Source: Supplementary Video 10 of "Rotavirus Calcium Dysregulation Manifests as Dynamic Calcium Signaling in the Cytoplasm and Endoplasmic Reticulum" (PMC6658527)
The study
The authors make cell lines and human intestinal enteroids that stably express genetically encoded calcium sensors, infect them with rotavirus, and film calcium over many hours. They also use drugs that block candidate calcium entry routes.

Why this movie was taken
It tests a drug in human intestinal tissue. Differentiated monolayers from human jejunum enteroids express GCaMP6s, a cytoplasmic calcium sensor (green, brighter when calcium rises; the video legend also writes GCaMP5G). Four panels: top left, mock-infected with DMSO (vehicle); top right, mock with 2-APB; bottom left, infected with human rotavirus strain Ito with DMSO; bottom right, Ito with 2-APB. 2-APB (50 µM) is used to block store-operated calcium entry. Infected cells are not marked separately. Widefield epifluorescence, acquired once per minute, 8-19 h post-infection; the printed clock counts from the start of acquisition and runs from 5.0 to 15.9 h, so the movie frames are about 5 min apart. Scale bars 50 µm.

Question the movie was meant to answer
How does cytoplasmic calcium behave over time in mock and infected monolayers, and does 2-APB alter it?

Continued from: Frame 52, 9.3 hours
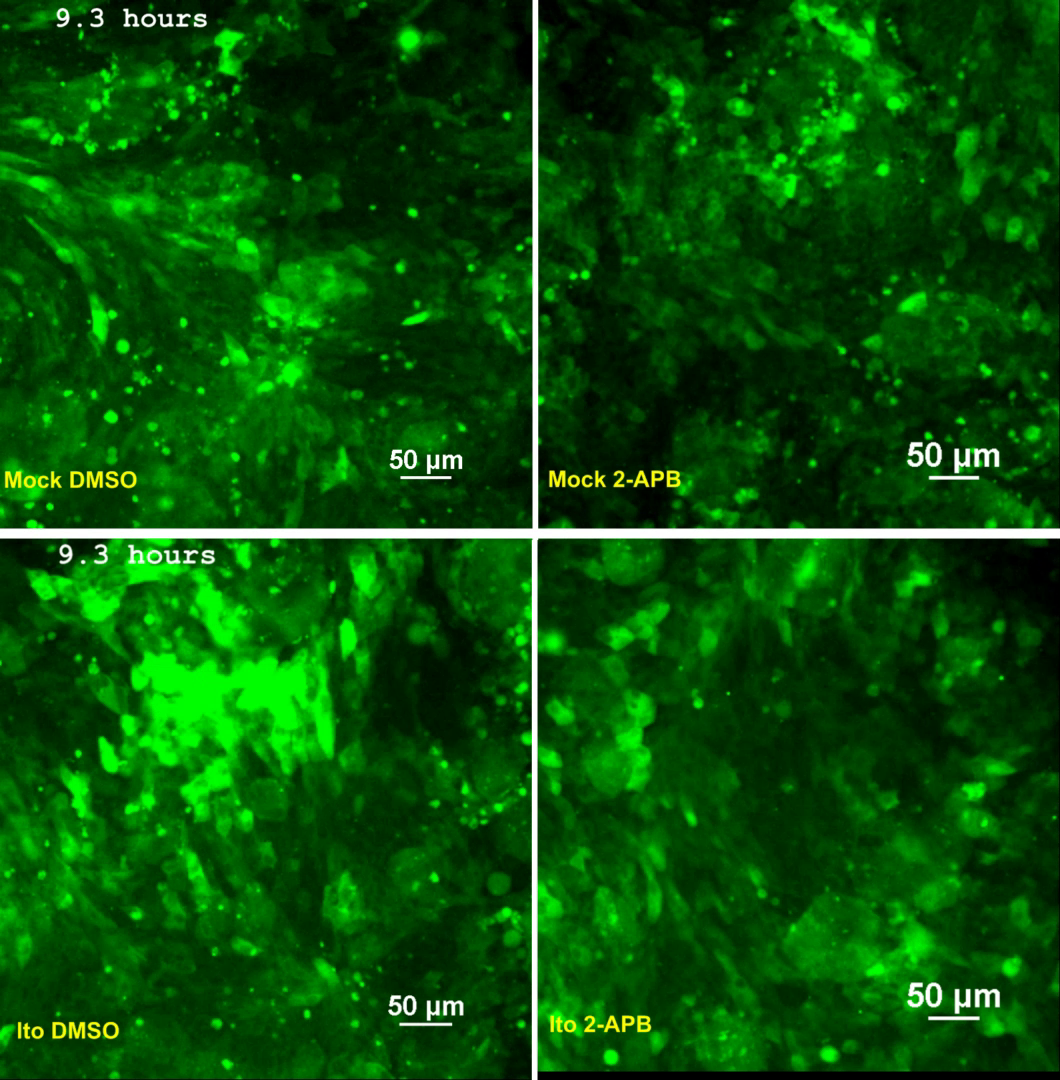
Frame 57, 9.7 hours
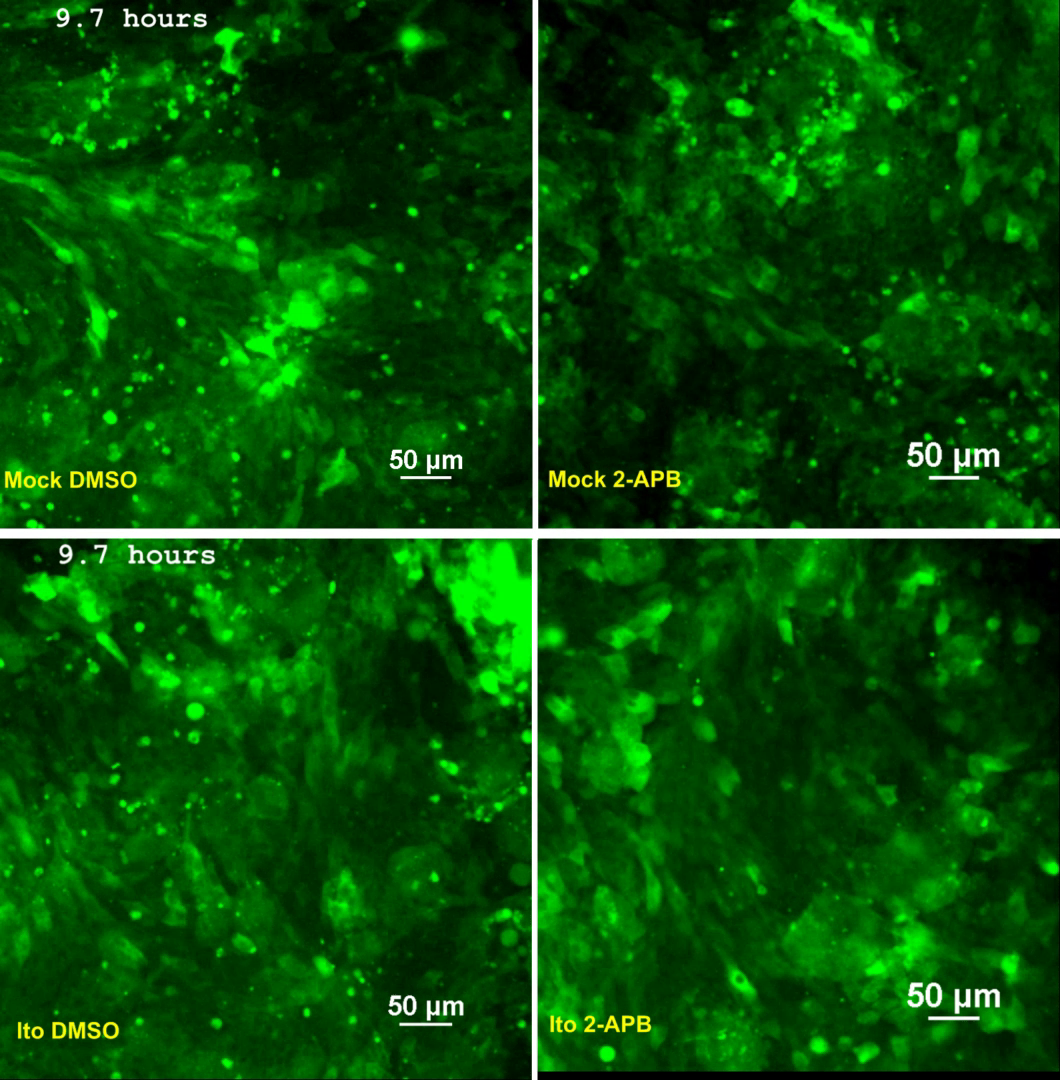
Calcium bursts now appear in groups of cells in the uninfected tissue too, so a small grouped response is not by itself a sign of infection. In mock 2-APB, several neighbouring cells saturate GCaMP6s at 9.4 h and clear by 9.5 h. The mock DMSO mid-monolayer site flashes at 9.4 h, dims, then recruits cells across roughly 100 µm at 9.7 h. This corrects my view that mock activity recruits no groups; larger sheets still occur only with infection so far.

In Ito DMSO, the 9.3 h sheet recovers within one frame. After a quiet spell, another sheet, at least 140 µm long and cut off by the field edge, saturates at 9.7 h beyond the dim area, whose cells barely respond.

Ito 2-APB fires at the tissue edge at 9.4 h, then in a group about 80 µm across at 9.5 h. Most of that group recovers by 9.6 h, but one cell stays bright around a dark, nucleus-like centre through 9.7 h. It could be an infected source cell or a slow-clearing responder.

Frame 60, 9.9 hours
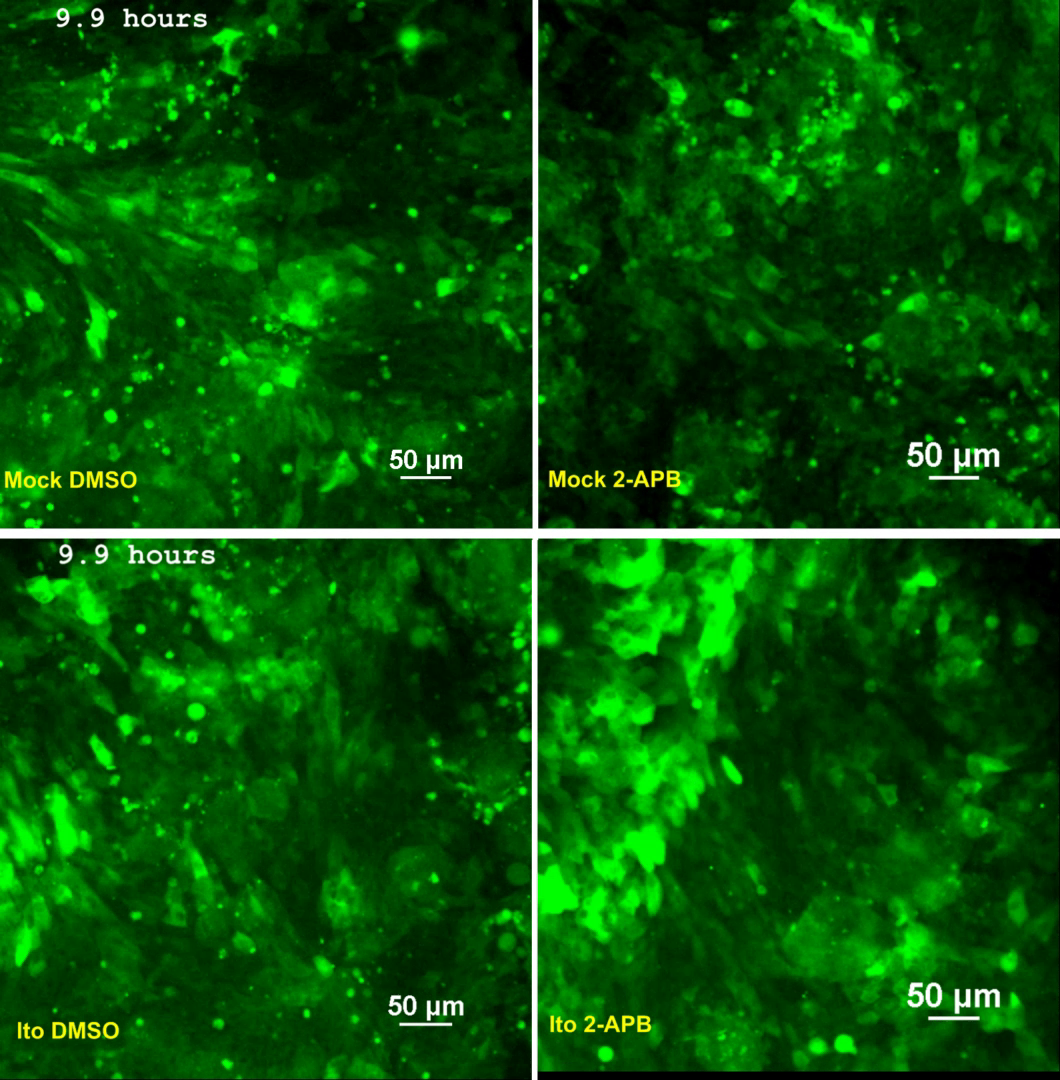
The 2-APB-treated infected epithelium now produces its largest calcium event so far, so the drug clearly leaves long-range signalling possible. In Ito 2-APB, a patch over 100 µm across saturates GCaMP6s at 9.8 h and clears by the next frame. At 9.9 h, cells in a distant territory about 400 µm long, cut off by the field edges, light up together. Many saturate while others rise only partly, and a lone elongated cell responds just beyond the margin. This fits diffusing ADP acting on cells of unequal sensitivity. The two territories suggest separate sources, probably infected cells. The cell with the dark nucleus-like centre fades during 9.8 h, so its rise was prolonged but reversible; its role stays unclear.

In Ito DMSO, the 9.7 h sheet recovers within a frame. By 9.9 h, elongated cells across roughly 200 µm at another edge brighten, with quieter neighbours between them.

The mock DMSO group fades gradually while a lone cell brightens; in mock 2-APB a few cells flicker at 9.8 h.

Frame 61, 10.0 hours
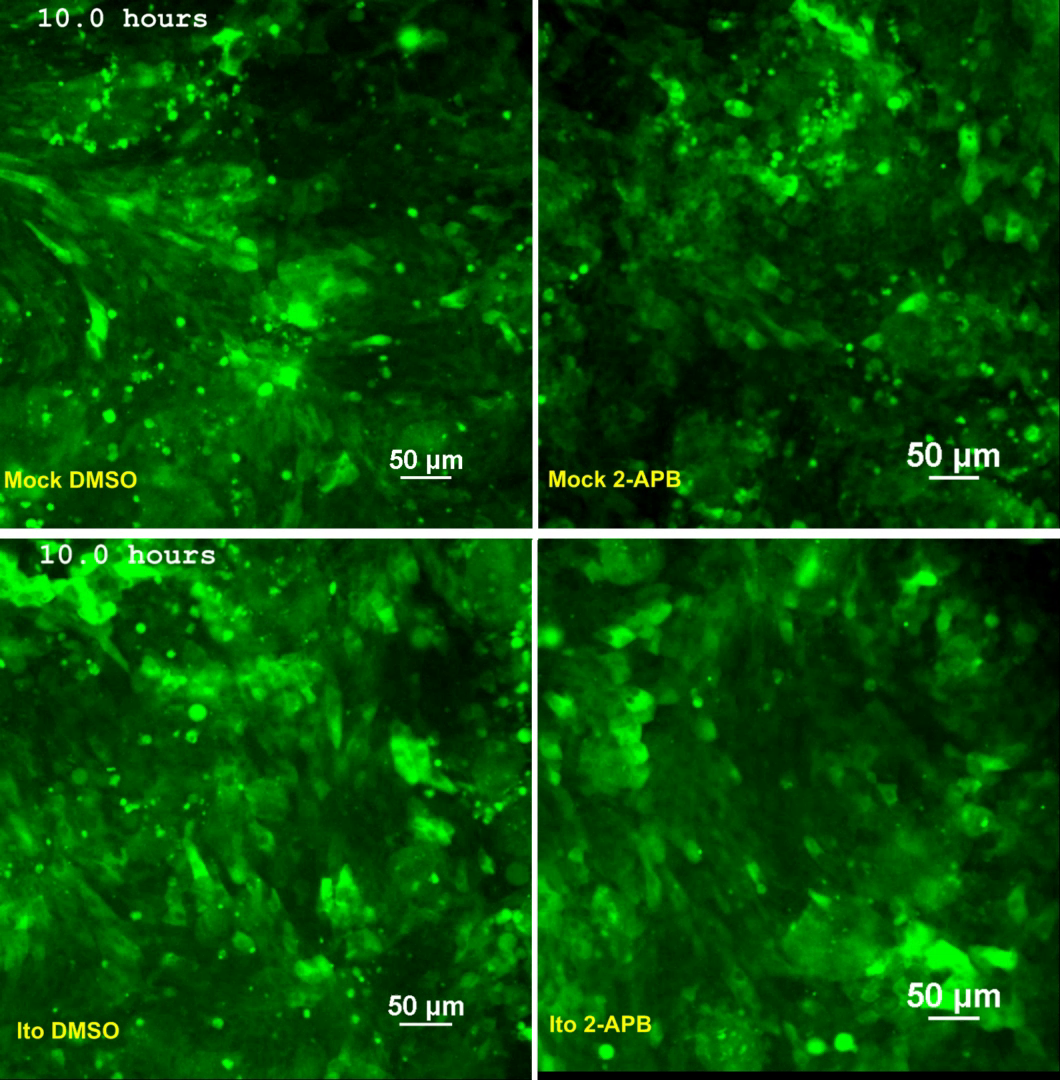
Both infected epithelia hand activity from one territory to another within about 5 min. In Ito 2-APB, the 400 µm territory returns near baseline, so pumps can clear even this largest load under the drug. The conspicuous cluster within it stands out again as a short, moderately bright column, no brighter than before the wave, so it shows a steady difference rather than slow clearing. Meanwhile the opposite corner territory, which fired at 7.2, 7.3 and 9.8 h, saturates GCaMP6s again in a group about 100 µm across. Its repeated firing suggests a persistent source nearby, possibly an infected cell.

In Ito DMSO, the edge group recovers while a different corner group brightens strongly. Several compact clusters around the dim area brighten too, separated by quiet cells, which suggests either multiple small sources or unequal sensitivity to a diffusing messenger such as ADP.

Mock DMSO gains a bright slender cell while its mid-monolayer group persists; mock 2-APB brightens only in a few cells.

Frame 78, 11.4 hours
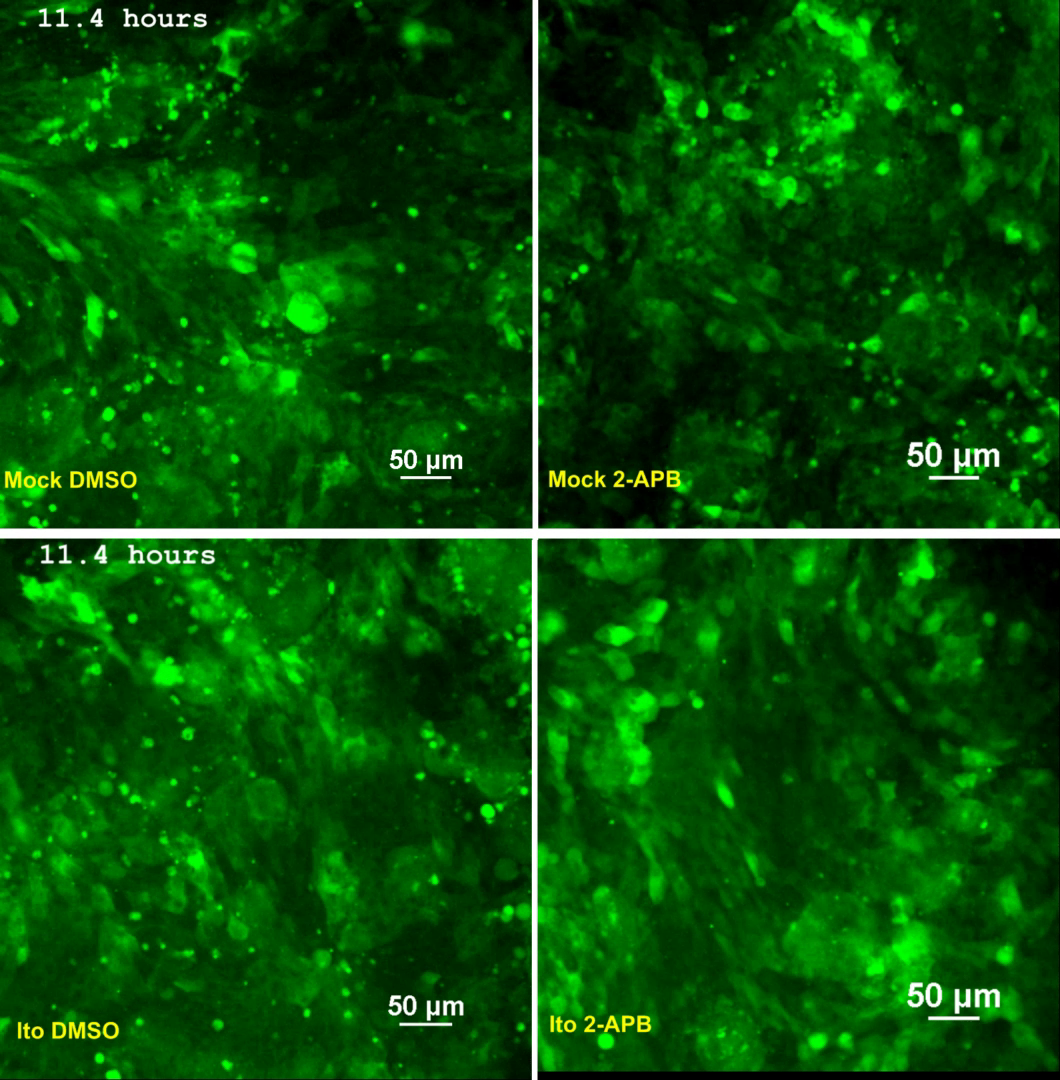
The infected, vehicle-treated epithelium keeps firing, with one broad sheet among more compact groups. In Ito DMSO, the clusters around the dim area clear by 10.3 h as a group at one corner brightens. A separate edge group saturates GCaMP6s at 10.5 h, and at 10.8 h a sheet about 125 by 235 µm, cut off by the field, saturates at the opposite corner and clears by 10.9 h. At 11.2 h the first corner saturates again across about 70 by 120 µm and clears by the next frame. That corner has fired repeatedly since 6.3 h, so a persistent source, perhaps an infected cell outside the field, is likely.

In Ito 2-APB, the corner group clears by 10.1 h, about 90 µm of neighbouring elongated cells brighten together at 10.3-10.4 h, and a small edge group fires at 10.5 h; later only single cells flare. The column within the 9.9 h territory stays moderately bright, from sustained calcium or high sensor expression.

In mock DMSO, one rounded mid-monolayer cell flashes repeatedly, including at 11.0 h, and saturates at 11.4 h, so it fires and recovers on its own without recruiting a sheet. Mock 2-APB barely changes.

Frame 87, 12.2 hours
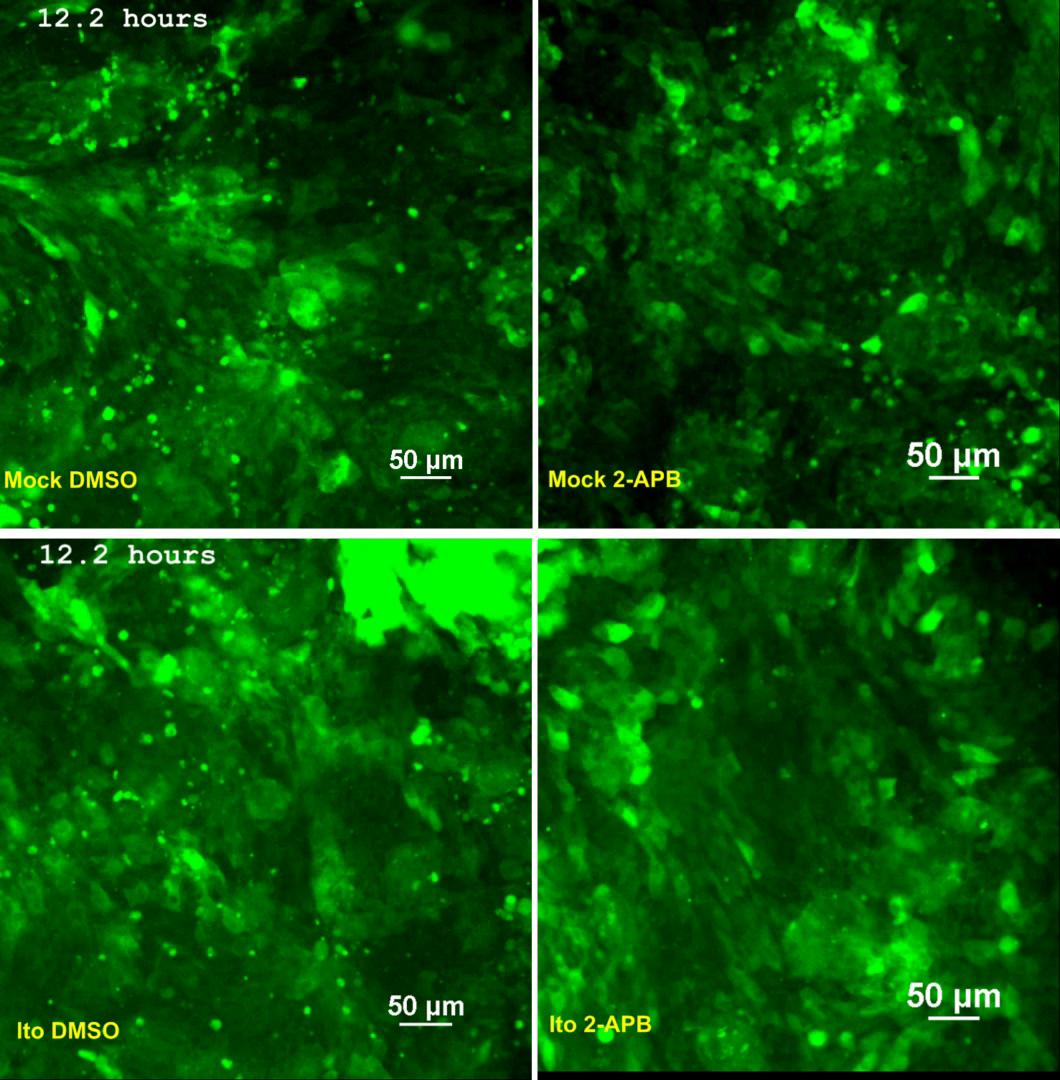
Both infected epithelia launch sheet-sized calcium waves within two frames of each other. In Ito 2-APB, cells across roughly 170 by 220 µm along one edge light up at 12.1 h as bright slender groups with dimmer cells between them, while the column and cells near it brighten too; all are near baseline by 12.2 h, when a small edge group brightens. This is the drug-treated tissue's first sheet since 9.9 h. The column's brief rise shows that its cells can still add calcium above their steady brightness.

In Ito DMSO, an edge group about 130 µm long fires at 11.8 h, then the repeatedly firing corner saturates GCaMP6s across roughly 190 by 110 µm at 12.2 h, cut off by the field edges, having been near baseline one frame earlier. A strip of slender cells within the sheet stays much dimmer, and scattered bright cells lie beyond its margin. In both panels, this patchiness fits an extracellular messenger, probably ADP, acting on cells of unequal sensitivity, although a source beyond the edge would be hidden.

In mock DMSO, the rounded cell dims by 11.7 h and is bright again near 11.9 and 12.1-12.2 h. Such repeated recovery makes lethal injury unlikely. Mock 2-APB barely changes.

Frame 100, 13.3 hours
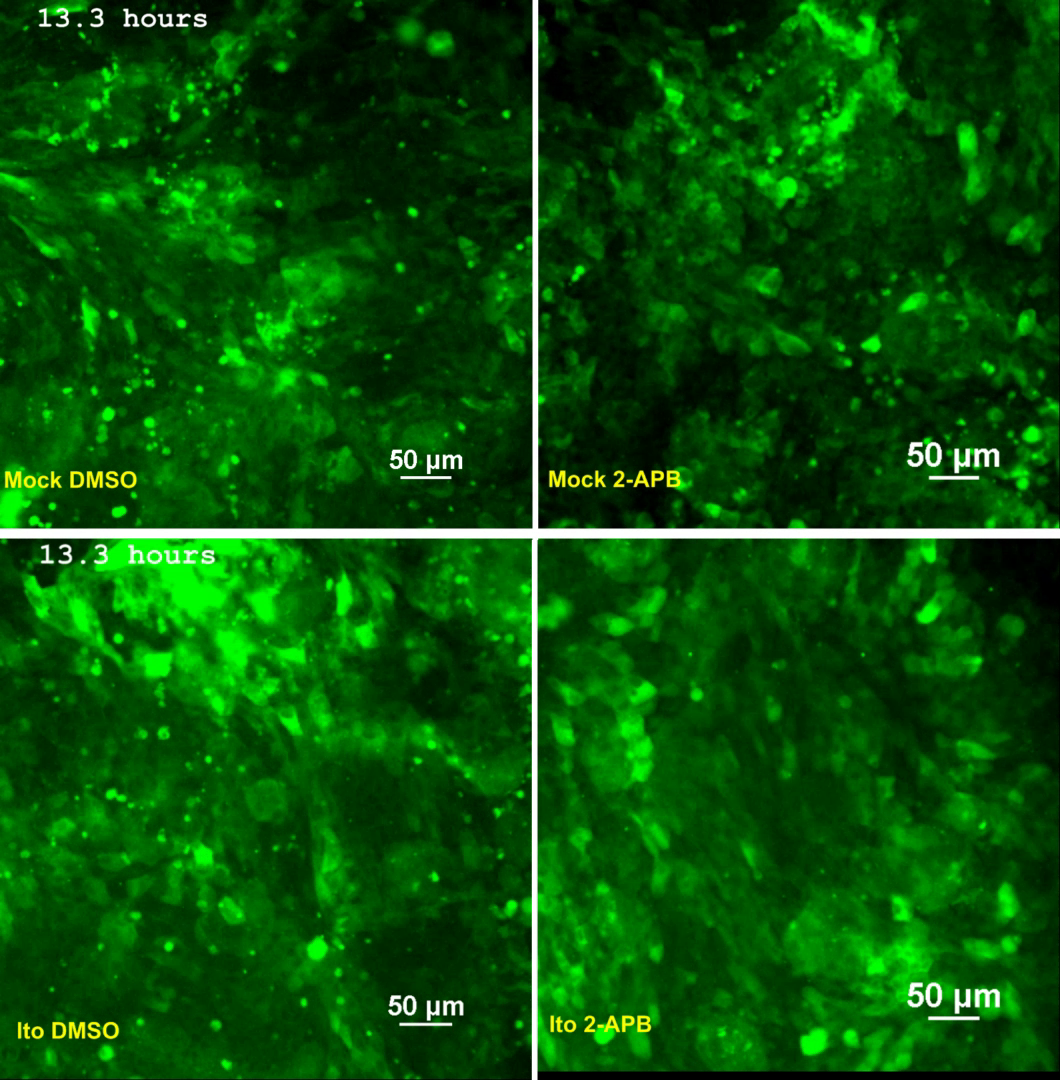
The infected, vehicle-treated epithelium recovers from one calcium wave, rests, then fires from a different territory. In Ito DMSO, the 12.2 h sheet is near baseline by 12.3 h, and only scattered cells flicker until 13.3 h. Then cells across roughly 250 µm along the same tissue edge brighten, with a saturated core and separate bright cells at its margin. This pattern again fits ADP diffusing from a source and reaching cells of unequal sensitivity, though the wave could also have been caught while spreading or fading. Elsewhere, a compact cell about 20 µm across becomes intensely bright at 13.2 h and stays so at 13.3 h. It outlasts a wave response, so it may hold calcium high through infection or stress.

Ito 2-APB recruits no sheet: an elongated cell flares and recovers, and a rounded edge cell is bright at 13.3 h. Fewer large waves under the drug remain plausible, but long lulls occur without it too.

In mock DMSO, the rounded mid-monolayer cell keeps cycling, bright at 12.4, about 12.8 and 12.9-13.1 h and dim between. Neighbouring cells among small bright bodies rise at 13.0 and again at 13.3 h, when the rounded cell is dim but intact, so activity alternates between adjacent cells without recruiting a sheet. Mock 2-APB barely changes.

